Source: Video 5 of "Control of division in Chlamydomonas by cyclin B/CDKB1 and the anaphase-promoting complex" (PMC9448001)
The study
The authors film single living Chlamydomonas cells, wild type and temperature-sensitive cell cycle mutants, to follow cell cycle proteins and microtubule structures. Chlamydomonas divides by multiple fission: a grown cell can divide several times in quick succession inside the mother cell wall.

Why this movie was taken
To test what separase (ESP1) does in division. In yeast and animals this protease cuts cohesin, which holds sister chromatids together; further roles have been proposed. The cells are esp1 temperature-sensitive mutants (allele not stated for this movie) at non-permissive temperature (about 33 °C), expressing EB1-mNeonGreen. EB1 binds the plus ends of growing microtubules. Left: brightfield. Right: EB1-mNeonGreen in green, chloroplast autofluorescence in red. Single focal plane, 63x objective, one frame every 3 min; the printed clock runs from 9:00 to 18:57 (h:min). No scale is stated. The empty plot at top right is not explained.

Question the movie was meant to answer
How do the EB1 signal and cell shape change over time in cells lacking ESP1 function, and does this differ from wild type?

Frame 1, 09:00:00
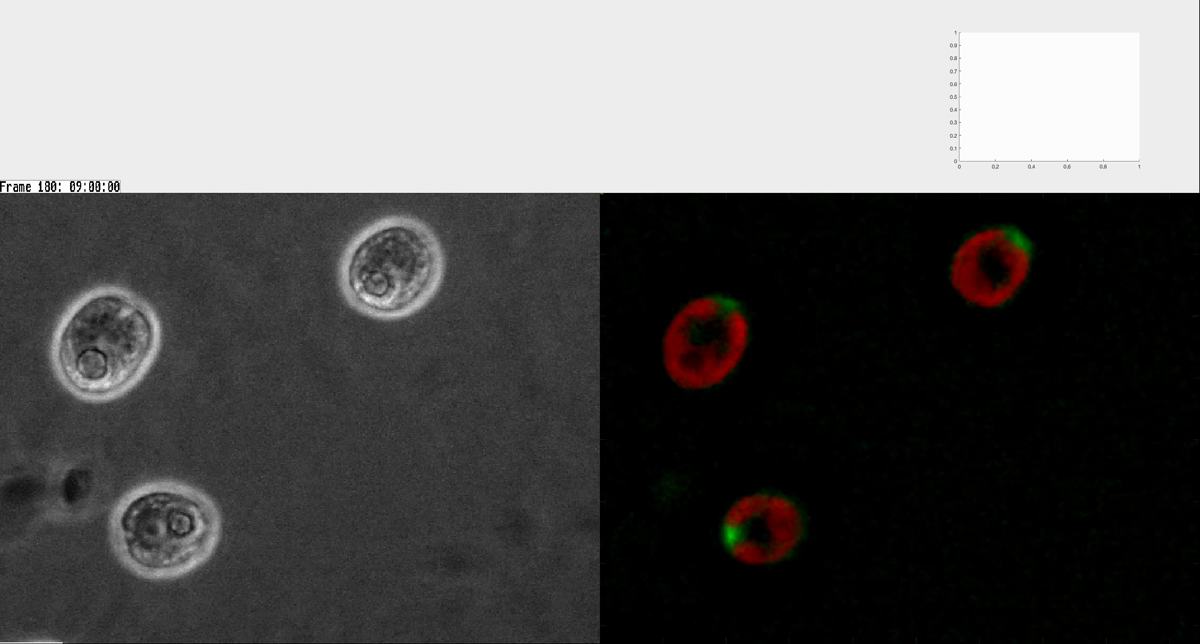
Three Chlamydomonas cells sit in interphase, still single and uncleaved, with their microtubules organised from one pole. In each, EB1-mNeonGreen concentrates in a patch at one end of the cell, where the cup-shaped chloroplast, seen by its autofluorescence, opens. This is the anterior end, where the basal bodies are known to nucleate microtubules that run back beneath the cell cortex, so the patch probably marks dense plus-end growth near them. The round body at the opposite side in brightfield is the pyrenoid, the chloroplast's carbon-fixing compartment, which confirms the polarity. The dark region within the cup should hold the nucleus and cytoplasm.

In wild type, a grown cell loses this anterior EB1 focus as it enters mitosis, builds a spindle, then lays microtubules along the cleavage furrow, and repeats this within the mother wall. Separase would normally cut cohesin so that sister chromatids can part at anaphase. With ESP1 inactivated, the movie asks whether the spindle persists, whether EB1 moves on to the furrow, and whether cells cleave or start new cycles despite unseparated chromosomes. Neither DNA nor cohesin is labelled, so chromosome separation itself cannot be seen. No cell shows a spindle or furrow yet, so no ESP1 defect is visible.

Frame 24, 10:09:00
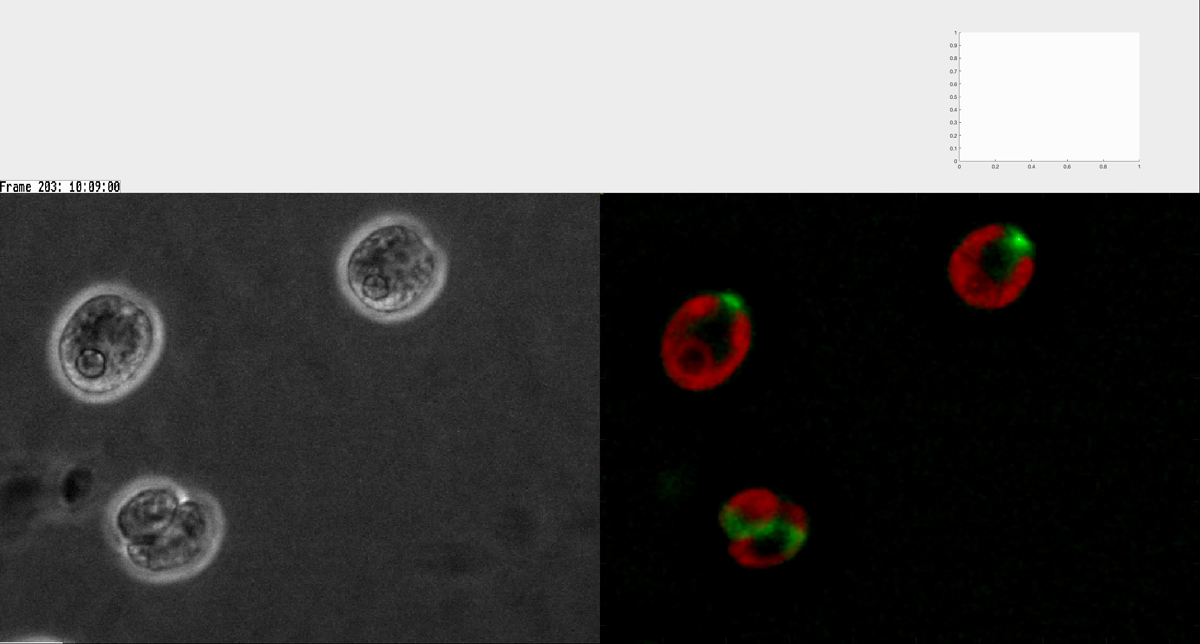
The lowest cell has entered division and cleaved, so losing ESP1 function does not stop this cell from moving its microtubule growth to the furrow or ingressing. EB1 stays focused at the anterior pole until 09:39. At 09:42 a larger, very bright oval mass replaces it just inside that pole while EB1 almost vanishes from the rest of the cell, probably a spindle, though its poles are not resolved. By 09:45 the mass has dimmed and moved inward, and from 09:48 EB1 forms a band between two chloroplast halves, along a cleft that opens first on the posterior side in brightfield, so microtubules probably grow along the cleavage plane. The spindle-like stage is as brief as in the study's wild-type movie, where it fills a single 3-min frame. The pyrenoid ring is still visible at 09:42 and gone by 09:48; in other work the mother's pyrenoid dissolves rapidly at division (PMC13086578).

By 10:09 the boundary is oblique and bent, and EB1 spreads toward both its ends. The lobes may be shifting within the mother wall, or a second furrow may be starting. If cohesin persists, the cell is probably cleaving around unseparated chromatids, which remain unseen.

The other two cells keep their pyrenoids and anterior EB1 and remain undivided, so entry is asynchronous.

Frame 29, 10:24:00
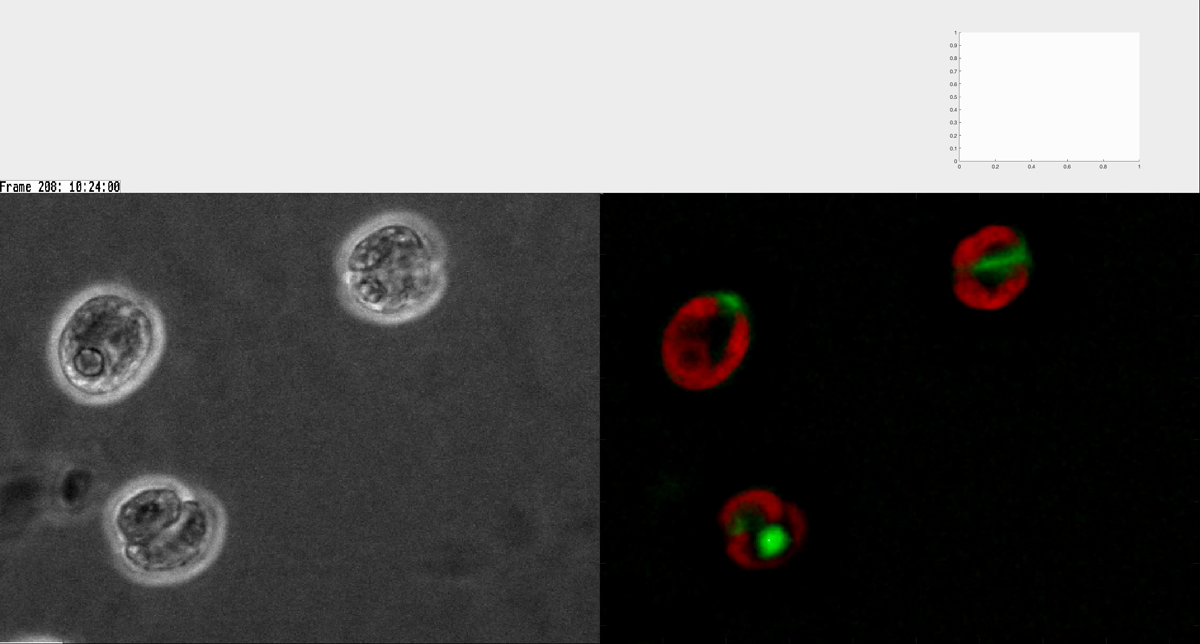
The upper cell now enters mitosis and runs quickly into cleavage, with no long spindle arrest. Its anterior EB1 focus lasts until 10:15. By 10:18 EB1 fills a bright, broad mass lying across the later cleavage axis, probably a spindle, though its poles are not resolved; at 10:21 the mass is already moving inward. By 10:24 EB1 forms a line running inward from the anterior end between chloroplast lobes, and the posterior margin is notched in brightfield. Microtubules therefore seem to switch from spindle to furrow within about six minutes, even if cohesin still holds the chromatids.

The lowest cell probably starts a second mitosis: its furrow EB1 gives way by 10:21 to a compact, bright patch in one lobe, 39 minutes after the first spindle-like mass at 09:42. The other lobe shows only faint EB1. In the study's wild-type movie the second mitosis comes 42 minutes after the first, but both daughters show equally bright spindles in the same frame. The timing here is therefore near normal and the symmetry is not, so one lobe may have kept all the unseparated DNA; a delayed or out-of-focus spindle is also possible.

The left cell remains in interphase.

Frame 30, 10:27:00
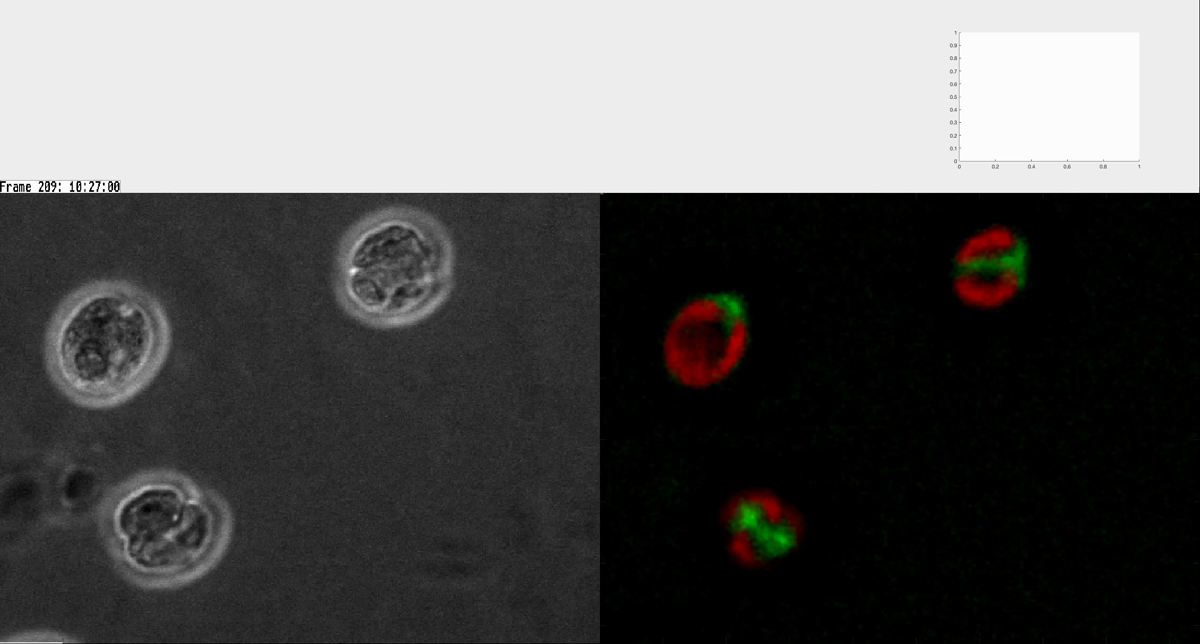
The lowest cell ends its second mitosis-like state quickly: the compact EB1 patch in one lobe, present since 10:21, breaks up within one 3-min frame. EB1 now lies in irregular clusters in both lobes, joined across the old boundary, and is dimmer than the patch was. If the patch was a spindle, it was taken apart without a lasting arrest, so mitotic exit probably does not need separase to part the chromatids. The sudden signal in the other lobe means it also has growing microtubules, probably early furrow arrays, which weakens my suggestion that it was inactive. Whether it holds DNA remains unknown.

The upper cell advances cleavage. EB1 spans the gap between chloroplast lobes and spreads along the anterior cortex, while the chloroplast now looks split at the posterior side too, as expected when furrow microtubules extend across the cell.

The left cell keeps its anterior EB1. Its pyrenoid is less distinct, perhaps preparing for division, though a slight focus shift could also explain this.

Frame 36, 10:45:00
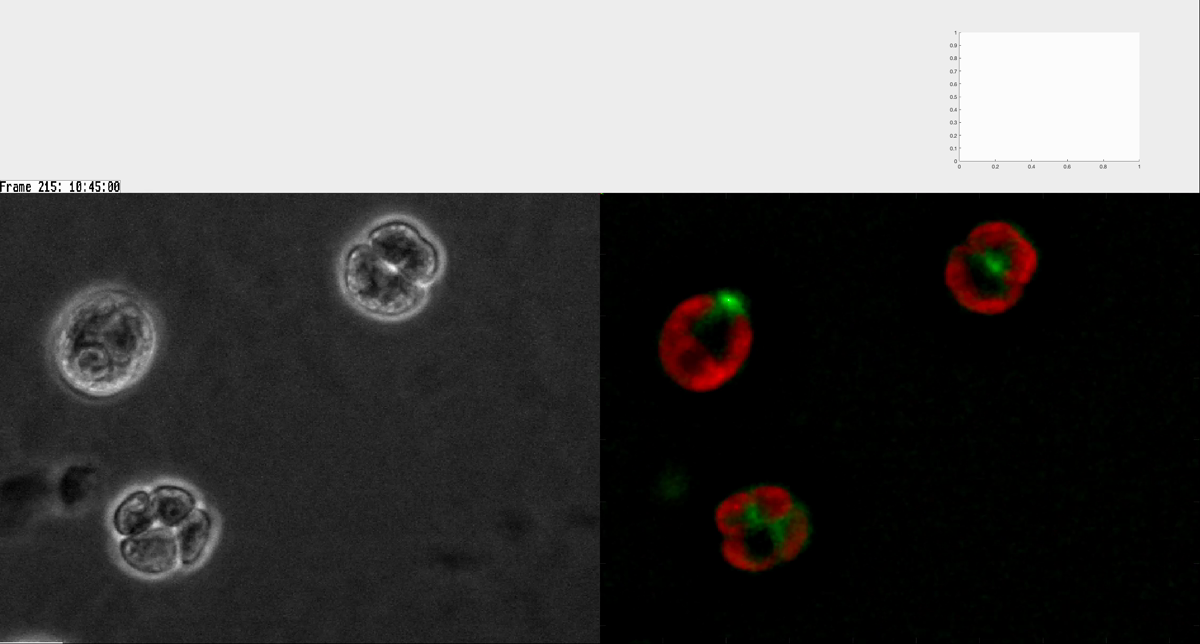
The lowest cell completes a second round of cleavage, so loss of ESP1 function does not stop repeated furrowing. EB1 sharpens at 10:30 into bright streaks in both original lobes, as expected for furrow microtubules, then fades from 10:33. Four lobes are distinct by 10:36 and well outlined by 10:45, with diffuse EB1 left mainly on their inner sides. Both halves therefore cleaved, further evidence against an inactive lobe. One lobe encloses a large region that excludes EB1, perhaps a nucleus, but how DNA is shared remains unknown.

The upper cell finishes or nearly finishes its first cleavage. EB1 leaves the anterior cortex and its band across the cell shortens to a central patch, while clefts deepen from both sides. Microtubule growth probably persists longest at the deep furrow; a second spindle is less likely, since no separate patch forms within a lobe.

The left cell stays in interphase with strong anterior EB1. Its pyrenoid is clear again from 10:30, so its earlier fading was probably focus, not preparation for division.

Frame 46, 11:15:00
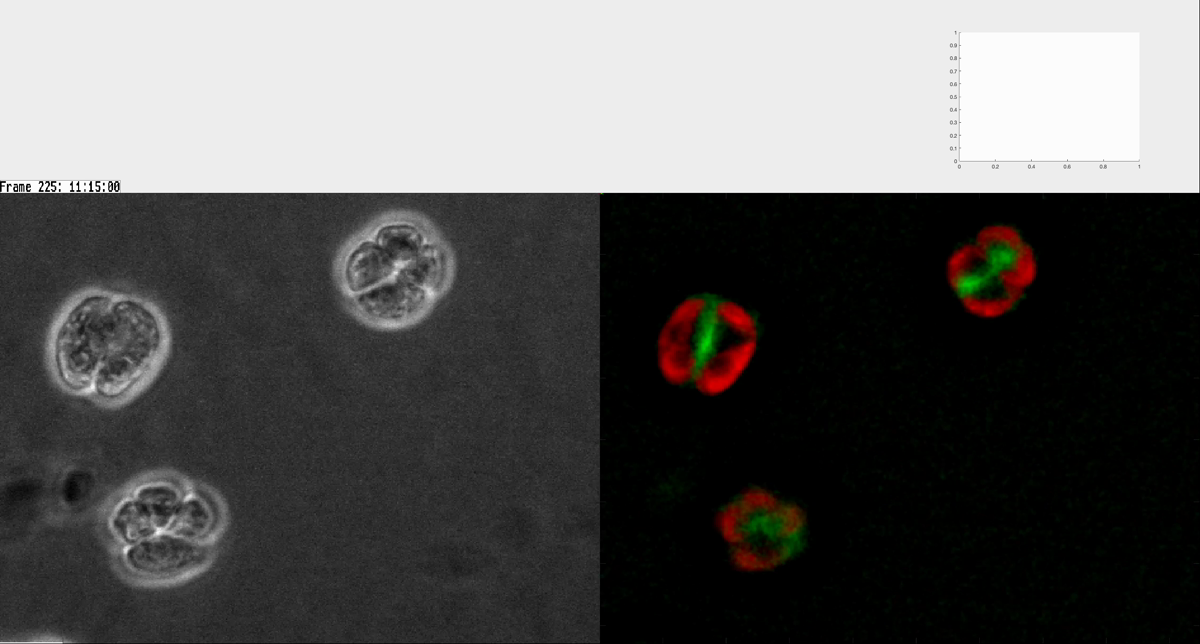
The left cell, the last to divide, now enters mitosis and moves straight into cleavage, so all three cells pass through this step without a lasting spindle arrest. Its pyrenoid becomes indistinct by 10:51, and its anterior EB1 focus persists until 11:03. At 11:06 a mass about three times larger lies just inside the anterior end, probably a spindle with unresolved poles. At 11:09 EB1 extends inward, and by 11:12 it is a thin band across the cell between two chloroplast halves, with the posterior margin notched in brightfield. Growing microtubules have probably moved to the furrow.

The upper cell passes through a second mitosis that, in this plane, occupies only one half. A compact EB1 focus appears beside the cleft at 10:57, a broad mass fills one half at 11:00, and a rounded patch remains there at 11:03 and 11:06, about 42 to 45 minutes after the first mass. The other half holds only a smaller patch, which brightens at 11:09 as the first breaks up; by 11:12 EB1 lies along boundaries in both halves as new clefts appear. Wild type keeps a similar interval, 42 minutes, but shows matched spindles in both halves. One half may have kept most of the unseparated DNA while both cleave, or the second spindle was missed.

The lowest cell's lobes shift within the mother wall, but EB1 stays diffuse. No third spindle is evident; it may have stopped dividing or be delayed.

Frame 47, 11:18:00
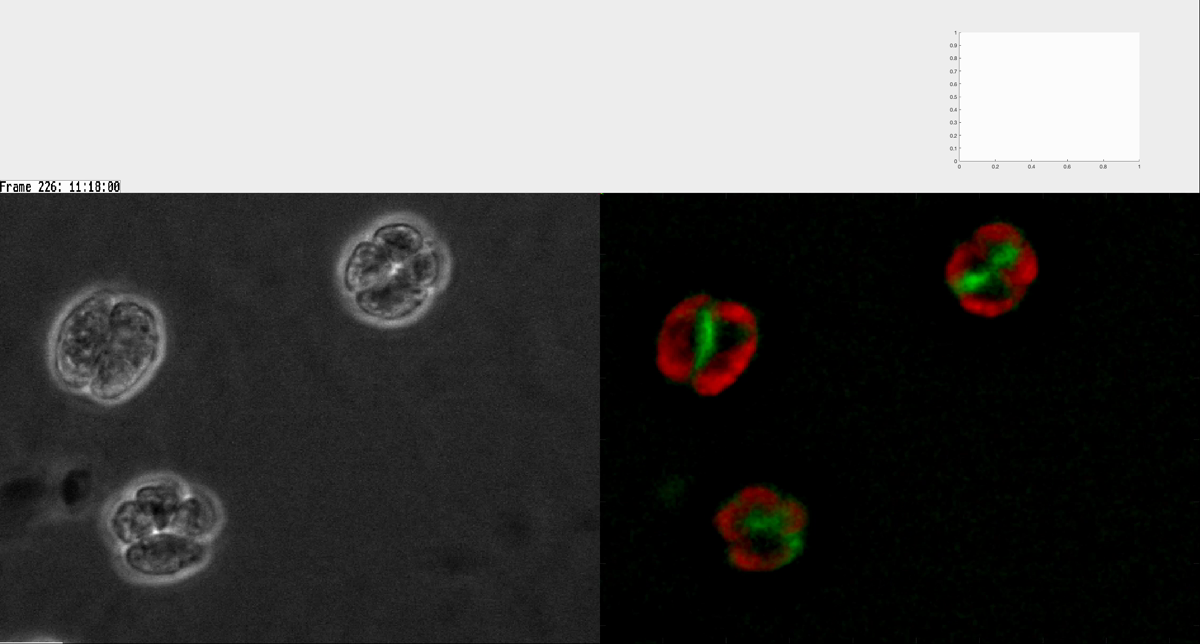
The left cell is deepening its first cleavage furrow. The anterior notch now extends inward as a distinct cleft between the two halves, facing the posterior notch. EB1 has drawn back from the anterior margin into a shorter, slightly bent band along the division plane. Microtubule growth is therefore probably following the part of the furrow still being cut and declining where the halves have already separated. The upper cell showed a similar retreat from the anterior cortex in its first cleavage.

In the upper cell, four lobes are now clearer and meet near the centre. EB1 remains in two streaks on opposite sides of that point, with a weaker link between them, each near a boundary between neighbouring lobes. This fits one second-round furrow in each daughter, so both probably cleave even though the earlier EB1 mass lay mainly in one. It does not show that both inherited DNA.

The lowest cell keeps its lobes and dim, diffuse EB1, with no new spindle-like patch.

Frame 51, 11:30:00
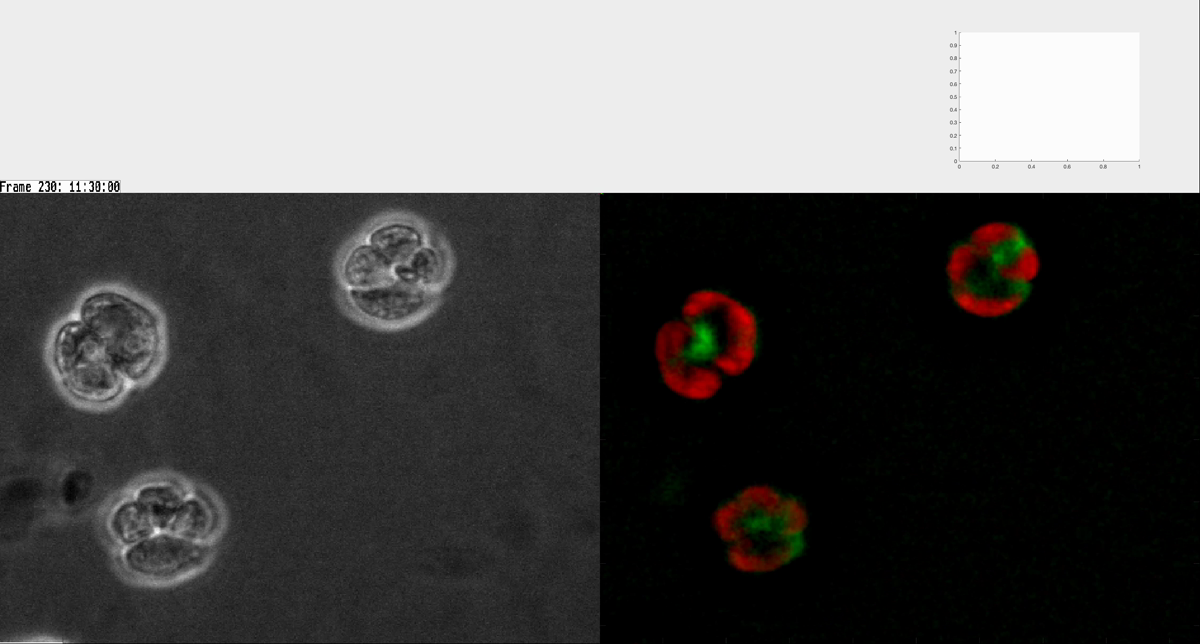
The left cell is probably finishing its first cleavage. EB1 shrinks from a band along the division plane to a wedge at 11:21, then to a compact central patch from 11:24, while clefts deepen from opposite sides and the halves shift against each other. Microtubule growth therefore probably persists longest where the halves are still joined, as in the upper cell's first cleavage; the study's wild-type cell shows the same retreat toward the centre, so this step looks normal. An early second spindle is less likely, only about 20 minutes after the first mitosis-like state. One half encloses a large EB1-poor region, perhaps a nucleus or vacuole; unequal DNA inheritance cannot be judged.

The upper cell winds down its second cleavage. One of its two EB1 streaks fades by 11:21 and the other dims by 11:24, while the lobes round up and separate more clearly. The furrow arrays are probably being taken apart as the cuts finish.

The lowest cell barely changes. Nearly 70 minutes after its second mitosis-like state, well beyond its first interval of 39 minutes, it shows no third spindle, so it has probably stopped dividing. It was the smallest of the three mothers, and division number is known to scale with mother size (PMC4841777), so stopping need not reflect the ESP1 defect.

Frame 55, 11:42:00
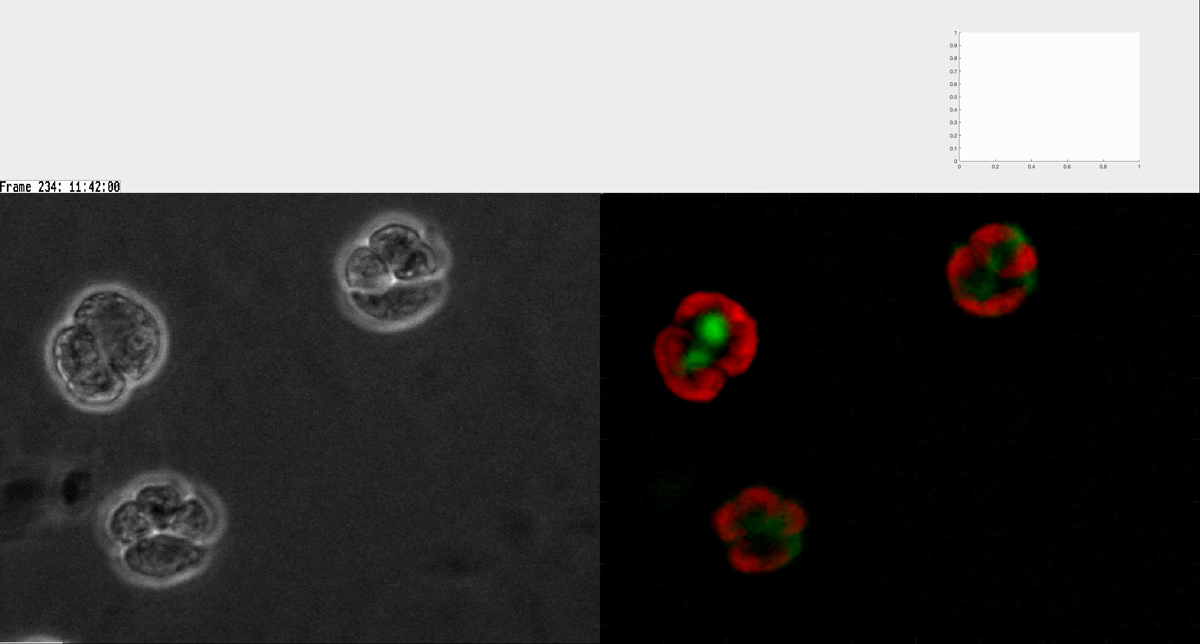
The left cell probably enters its second mitosis, again without waiting for separase. EB1 stays near the central division plane until about 11:36, gathers into one half by 11:39, and by 11:42 forms a bright, compact, rounded patch there. This is probably a spindle, though its poles are not resolved. It begins 33 to 36 minutes after this cell's first mitosis-like state, slightly sooner than in the other two cells.

A smaller, dimmer EB1 patch lies along the boundary or just inside the other half; it may be a weaker or out-of-focus spindle, or leftover furrow microtubules. All three cells have now shown EB1 concentrated mainly in one half at their second mitosis, whereas the study's wild-type cell shows two matched spindles in one frame. That would fit unequal inheritance of unseparated chromosomes, but a single focal plane and unlabelled DNA leave this open.

In the upper cell, EB1 brightens briefly between two lobes at 11:33, then dims by 11:42 without a lasting spindle-like patch. The lowest cell stays cleaved, with dim, diffuse EB1.

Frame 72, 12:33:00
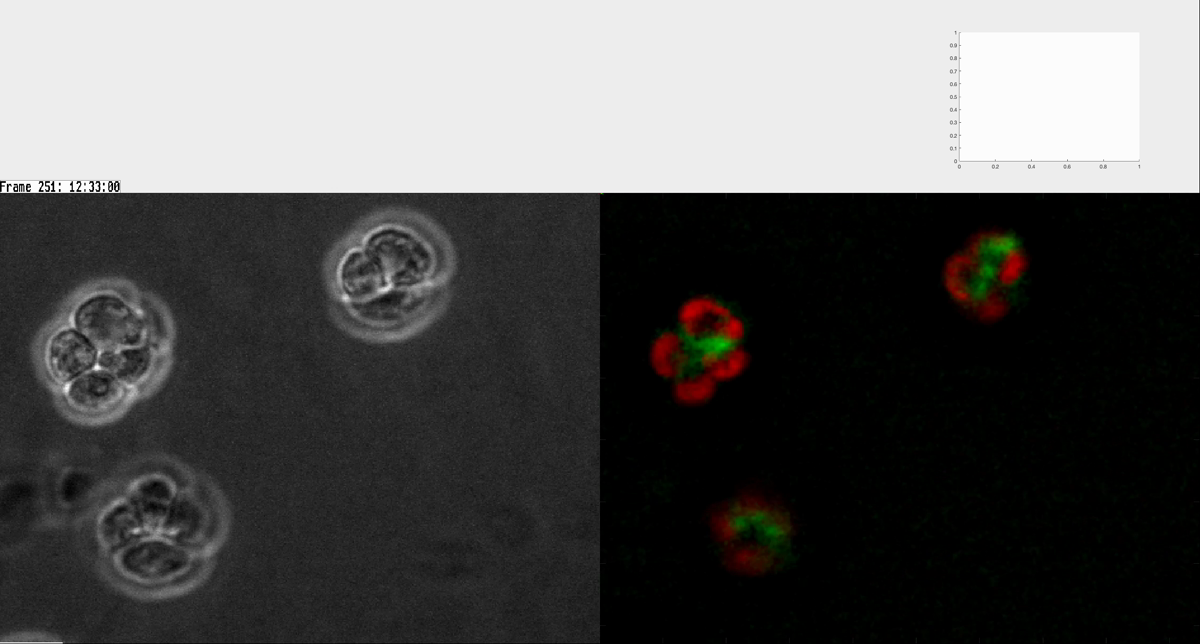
The left cell leaves its second mitosis-like state and cleaves in both halves, although only one showed a clear spindle-like patch. That patch lasts through 11:45. In the same frame EB1 in the other half has become a streak reaching the margin, where a chloroplast cleft opens, so this half begins its furrow with no matching spindle seen. By 11:48 the patch breaks up, and by 11:51 EB1 runs along a new cleft in its own half. Four lobes are distinct by about 11:57. Cleavage therefore probably does not need a local spindle, though a hidden one remains possible.

EB1 becomes diffuse around 12:15, then brightens at 12:27 along one side of the largest lobe. By 12:30 to 12:33 a small piece of chloroplast stands apart there and a small body appears in brightfield, probably a further, very unequal cut that followed no spindle-like mass, although focus drift may exaggerate it.

In the upper cell, a bright EB1 focus between two lobes at the margin lasts one frame, 12:00, and is gone by 12:03 with no clear new cleft. Wild-type spindles can be that brief, but this focus is small and EB1 persists elsewhere in the cell, so a third spindle is unlikely. The lowest cell keeps diffuse inner EB1. No cell has hatched.

